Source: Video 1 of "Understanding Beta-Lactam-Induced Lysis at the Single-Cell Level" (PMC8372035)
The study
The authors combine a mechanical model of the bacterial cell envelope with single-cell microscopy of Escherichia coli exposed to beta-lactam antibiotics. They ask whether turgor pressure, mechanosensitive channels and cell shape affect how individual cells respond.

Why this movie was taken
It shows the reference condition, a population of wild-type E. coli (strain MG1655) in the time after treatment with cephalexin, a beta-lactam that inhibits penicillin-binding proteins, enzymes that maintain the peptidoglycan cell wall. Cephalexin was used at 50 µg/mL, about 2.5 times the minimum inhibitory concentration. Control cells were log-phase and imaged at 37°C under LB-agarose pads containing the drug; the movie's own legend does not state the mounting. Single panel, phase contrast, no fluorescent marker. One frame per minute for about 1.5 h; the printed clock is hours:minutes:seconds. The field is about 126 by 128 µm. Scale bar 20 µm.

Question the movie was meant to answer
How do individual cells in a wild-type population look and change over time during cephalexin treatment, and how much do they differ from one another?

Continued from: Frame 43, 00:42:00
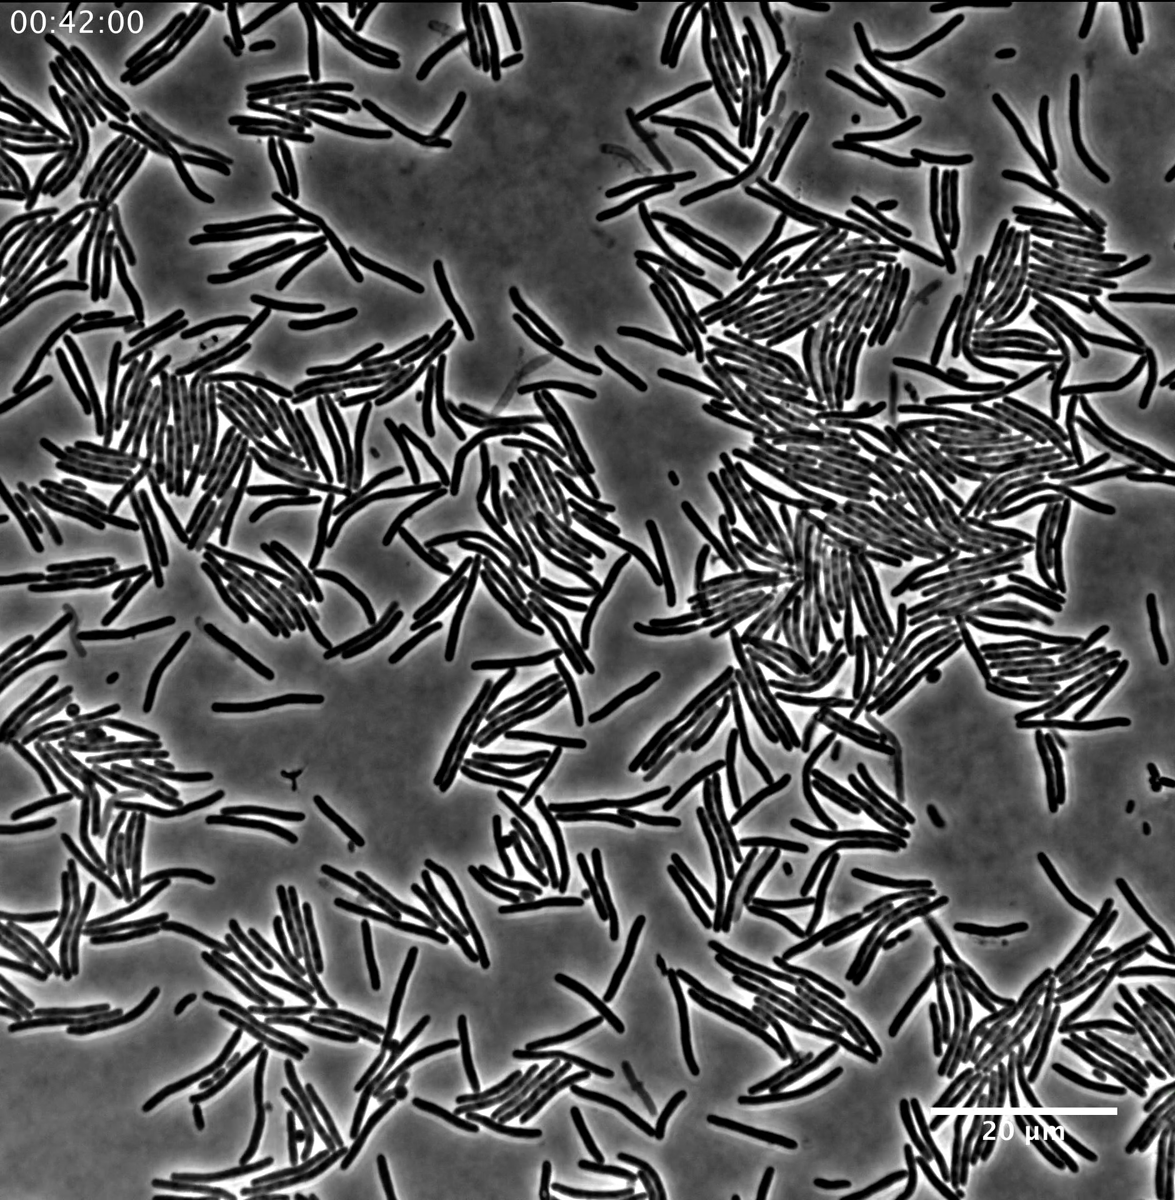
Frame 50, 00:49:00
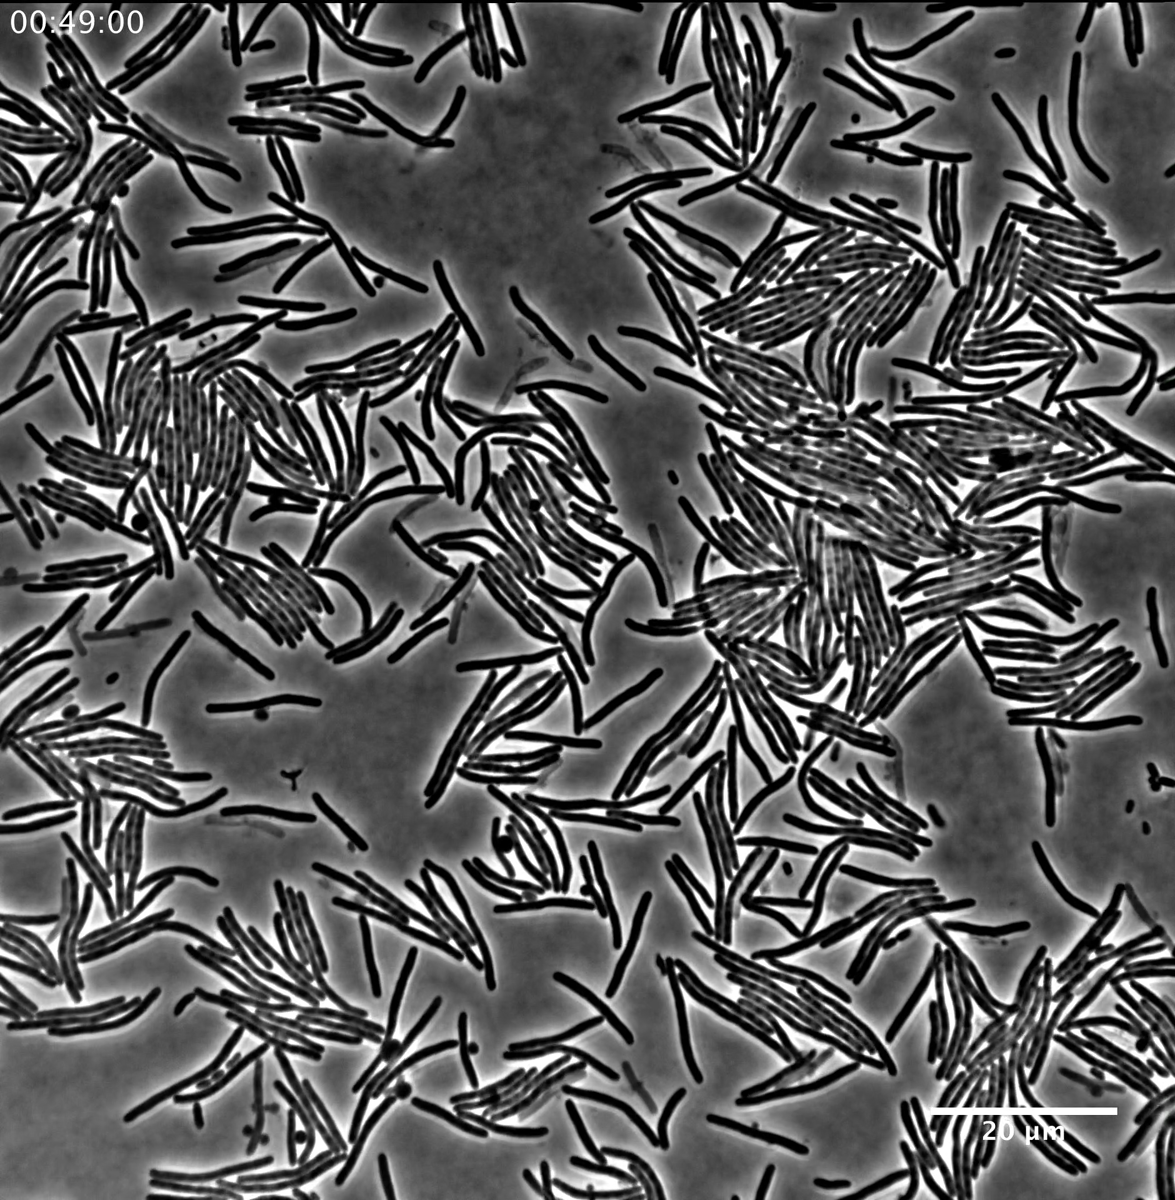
Envelope failure is speeding up, and losing a bulge does not always take the cell with it. At the right edge of the large packed colony, one of three parallel rods carried a bulge from about 42 minutes; it swelled steadily, and at 48 the rod became a ghost. The rod between it and the survivor had gone just before, while the third stays dark. The colony-edge bulge noted at 42 minutes lasted about as long, seven minutes, but when it vanished the rod beneath it stayed dark, with only a faint remnant at the site. That membrane may have torn off or retracted and resealed. Another rod, in the open space beside that colony, lost its dense contents within a minute without a resolvable bulge.

An isolated rod about 12 µm long has carried a bulge close to midcell since about 44 minutes. This supports a weak point at a stalled division site, although no septum is visible. Since then it has lengthened by only a few percent.

Elsewhere one member of a side-by-side pair has emptied while its partner stays dark, so shared surroundings do not set the time of lysis. Most cells remain dark, and measurable unbulged survivors lengthened by roughly 10–25%, so side-wall synthesis still continues.

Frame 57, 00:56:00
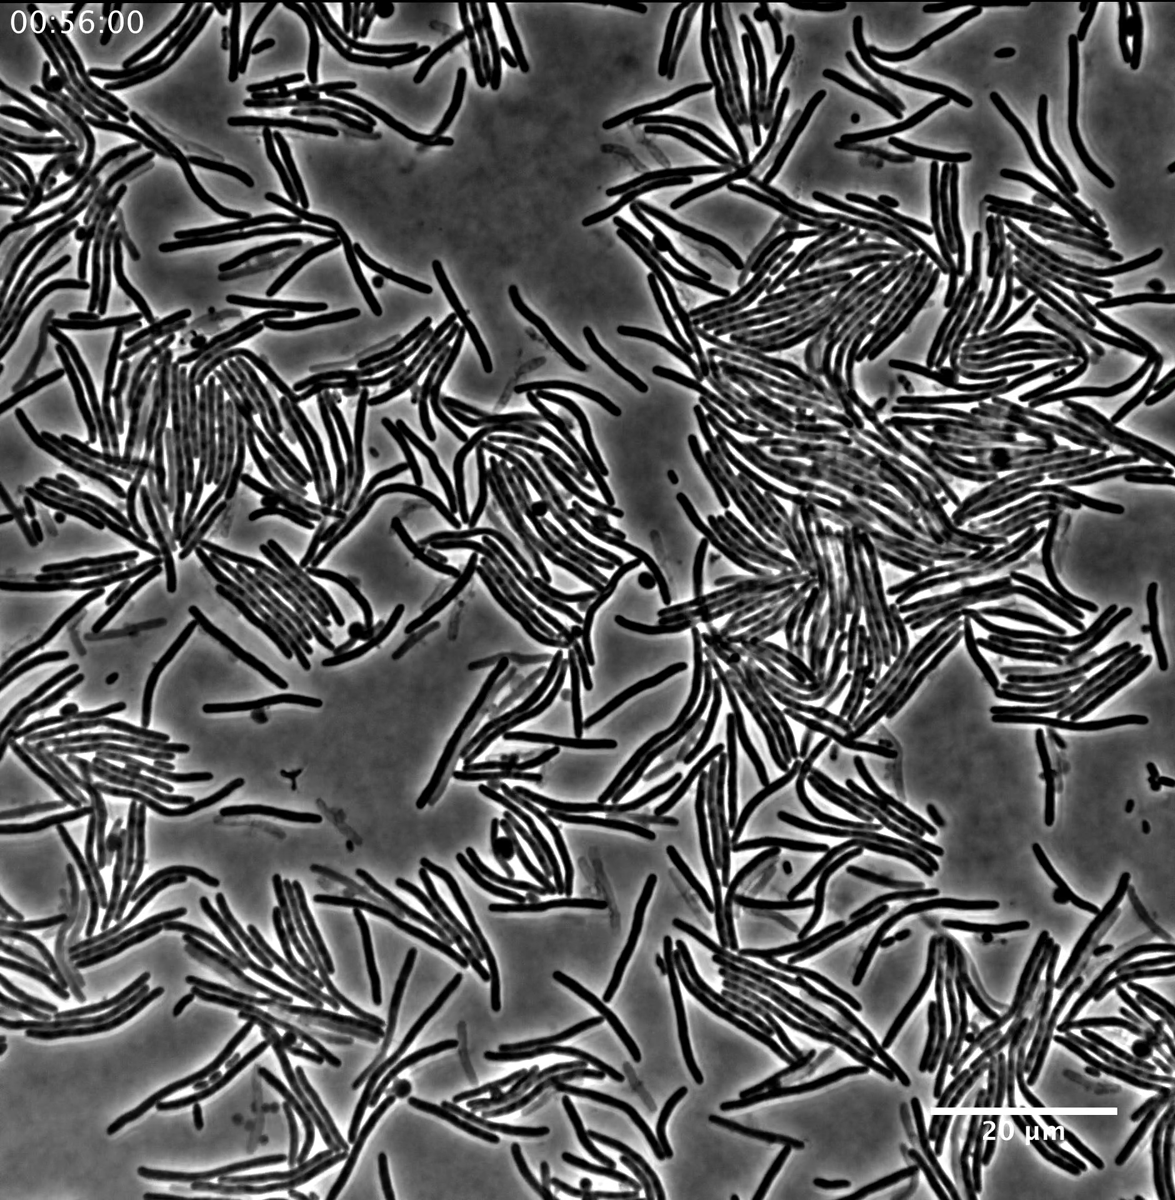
More envelopes are failing, and bulging is now often a brief step on the way to lysis. In the loose cluster below the large colony, one rod put out a dark bulge and became a pale ghost a minute later. An isolated rod nearby did the same near the end of the interval. Its dense cytoplasm had filled the bulge only briefly before the membrane probably ruptured. Some cells that paled without a visible bulge may therefore have bulged between frames.

Other lesions are far more stable. The isolated rod with a near-midcell bulge still carries it, now somewhat paler than the rod, and has lengthened by only a few percent in seven minutes. Another isolated rod, the survivor of an earlier parallel pair, put out a bulge at about 52 minutes and has stayed close to 9 µm. Bulged rods therefore seem to stall, perhaps because membrane escape through the wall gap has altered turgor or metabolism. The colony-edge rod that lost its bulge at 49 minutes is still dark, which favours resealing over delayed lysis.

Fresh bulges have appeared on several other rods, one next to a colony tip within a minute. Most cells remain dark, and measurable isolated, unbulged survivors lengthened by roughly 10–20%, so filamentation continues while the lysed fraction rises.

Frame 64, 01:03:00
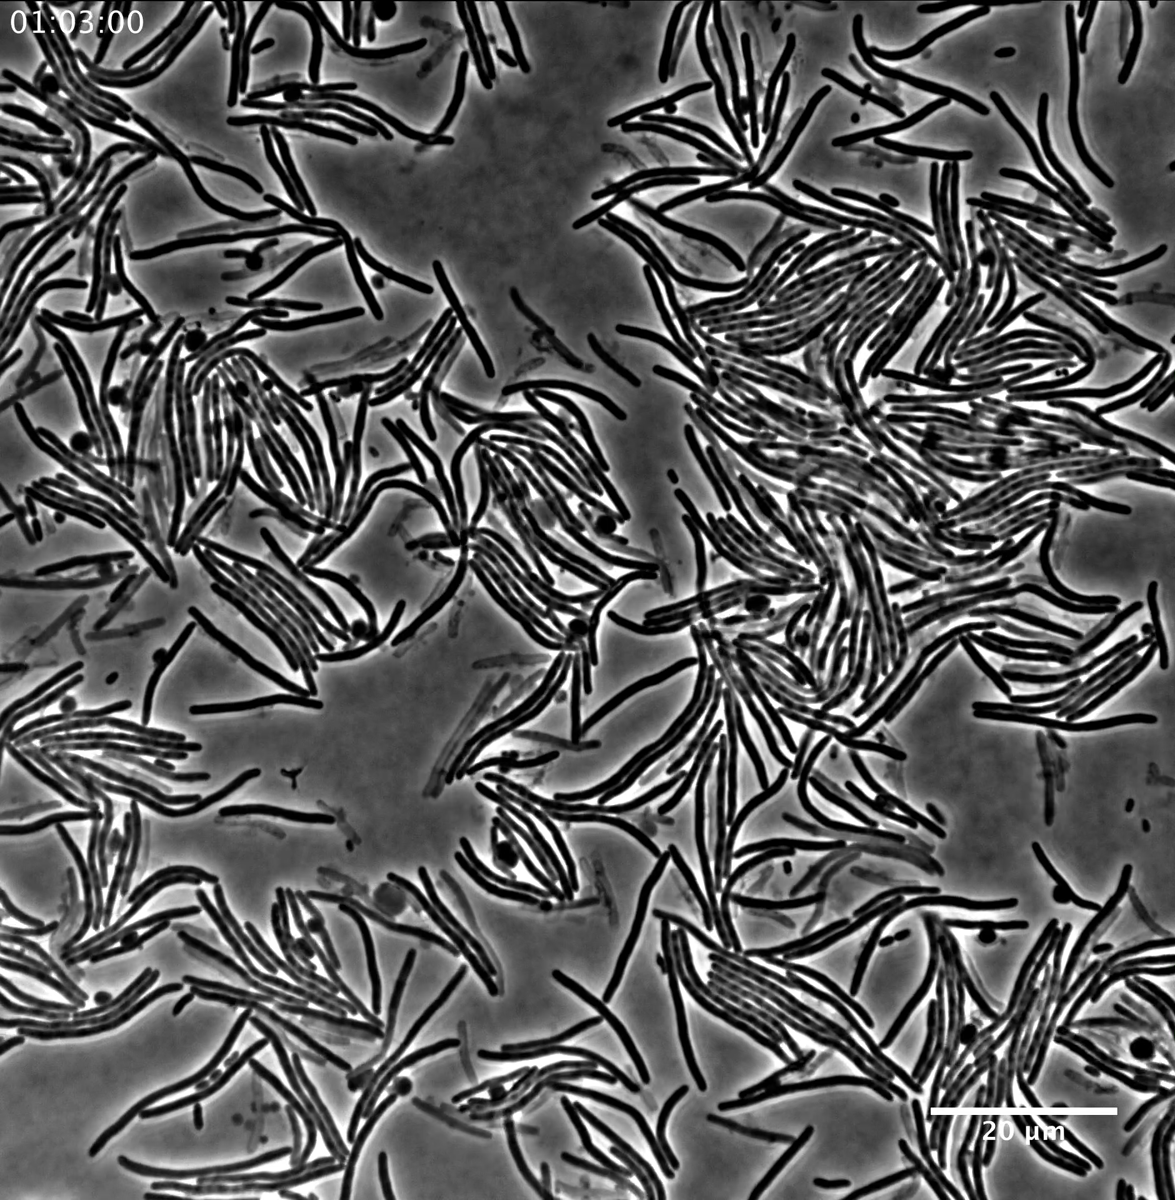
More cells are losing envelope integrity, and bulges now form across both packed colonies and loose groups. Beside the central open space, a long rod in a loose bundle put out a dark bulge near one end and emptied within about a minute, joining the ghosts beside it. The rod at the tip of the middle colony kept its dark bulge for at least two more minutes, lost it, and became a ghost a minute later.

A different course appears in the lower-left group. There a cell formed a small dark bulge at 58–59 minutes that ballooned within the next minute into a large, round, grey body, and it has stayed visible for at least three minutes. Its membrane has probably diluted or partly leaked its cytoplasm without collapsing.

The isolated 12 µm rod that seemed to be stalling lost its near-midcell bulge abruptly in the last minute, leaving only a faint remnant, yet the rod stays dark and has lengthened by roughly 10%. Its cytoplasm was probably already sealed off from the bulge, or resealed as the bulge burst. Other measurable survivors mostly lengthened by roughly 10–20%, one of them to nearly 20 µm, so side-wall synthesis persists despite the spreading lysis.

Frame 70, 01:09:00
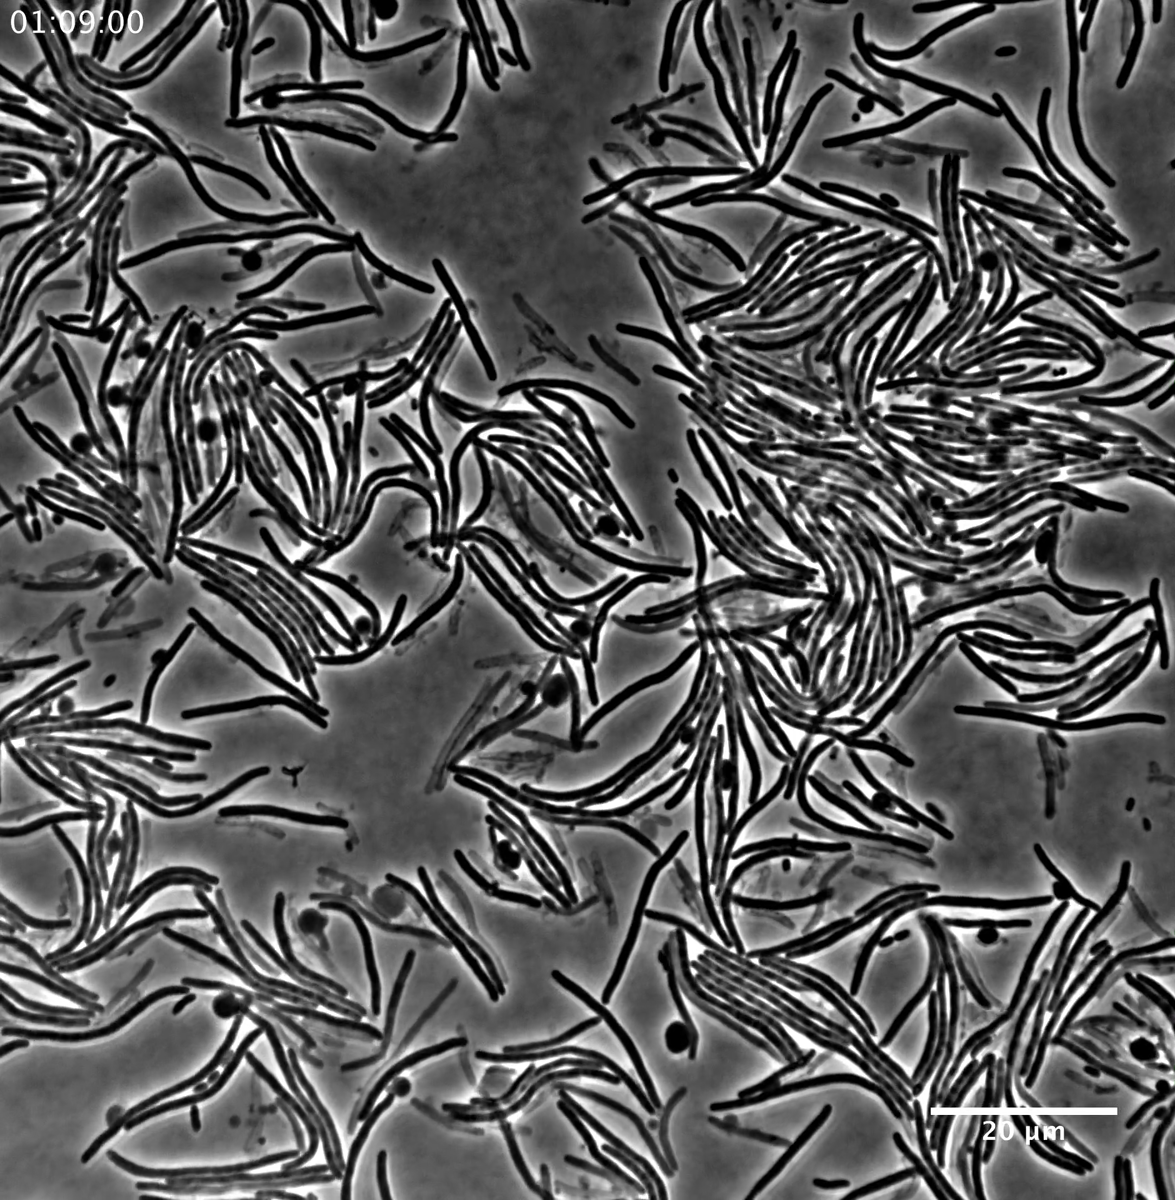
Envelope failure is now reaching neighbouring cells in patches. Several adjacent rods inside the middle colony have paled to ghosts, while rods along that colony's edge stay dark. Shared drug exposure or lost side support could contribute, but chance clustering is not excluded.

New bulges can be large and still hold cytoplasm. A rod at the right edge of the big colony pushed out a dark, elongated body within about a minute that has lasted at least three. An isolated rod below that colony formed a round one at 66 minutes that is now about 2.4 µm across, two to three cell widths, so membrane and cytoplasm have probably kept flowing through the wall gap. By contrast, a rod near the top emptied within about a minute with no bulge I can resolve.

Measurable unbulged rods lengthened by about 5–20%, the longest to about 22 µm, so the fastest filaments still double in length roughly every half hour. One isolated rod with a persistent side bulge stayed dark at about 9 µm, while the rod that lost its near-midcell bulge has lengthened by about 15%. Bulging can apparently halt growth before lysis, and losing the bulge can release it.

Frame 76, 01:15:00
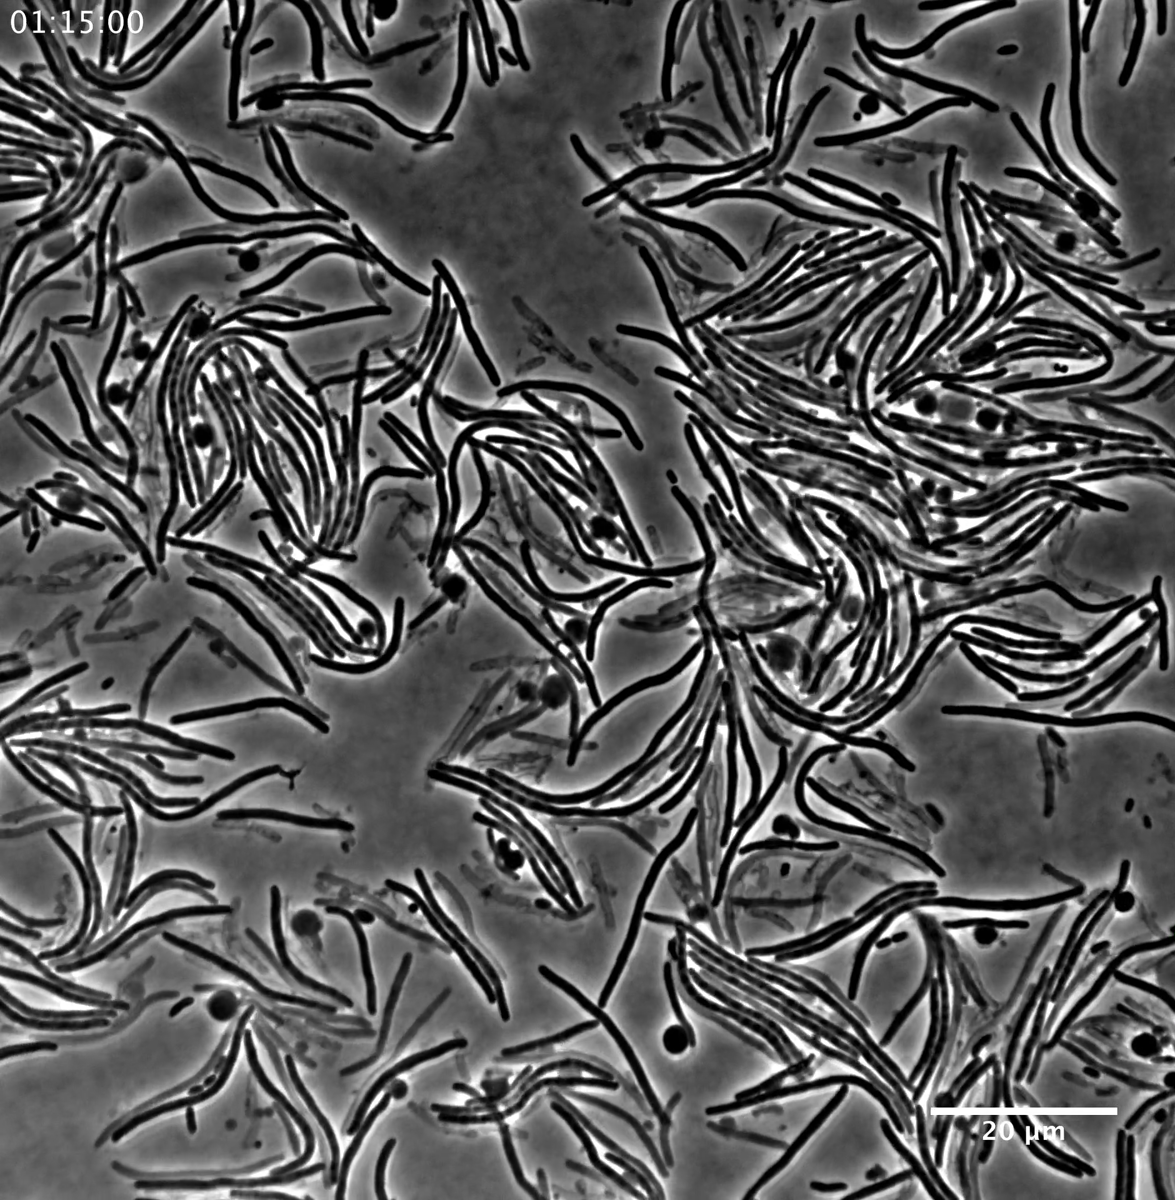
Lysis now outweighs elongation across the population: the total area of dark, intact cells, roughly level from about 42 to 60 minutes, is shrinking. On the right edge of the large colony, the rod with the dark, elongated body held its contents for another minute, then emptied within the next, leaving a faint outline, so its membrane probably tore abruptly. In the open space at left, two rods meeting at an angle became ghosts while the rod below stayed dark.

Inside the large colony, several round bulges appeared almost together within about a minute. One soon turned grey but kept its shape, suggesting partial leakage or dilution without collapse. A larger body lower in that colony also greyed over about four minutes. Close packing therefore does not prevent bulging, though earlier lysis of neighbours may have freed space.

The isolated rod below the colony still retains its big round bulge after nine minutes. Measurable unbulged rods gained roughly 5–15% in six minutes, the longest now about 25 µm, so survivors differ in growth rate but the fastest have not slowed.

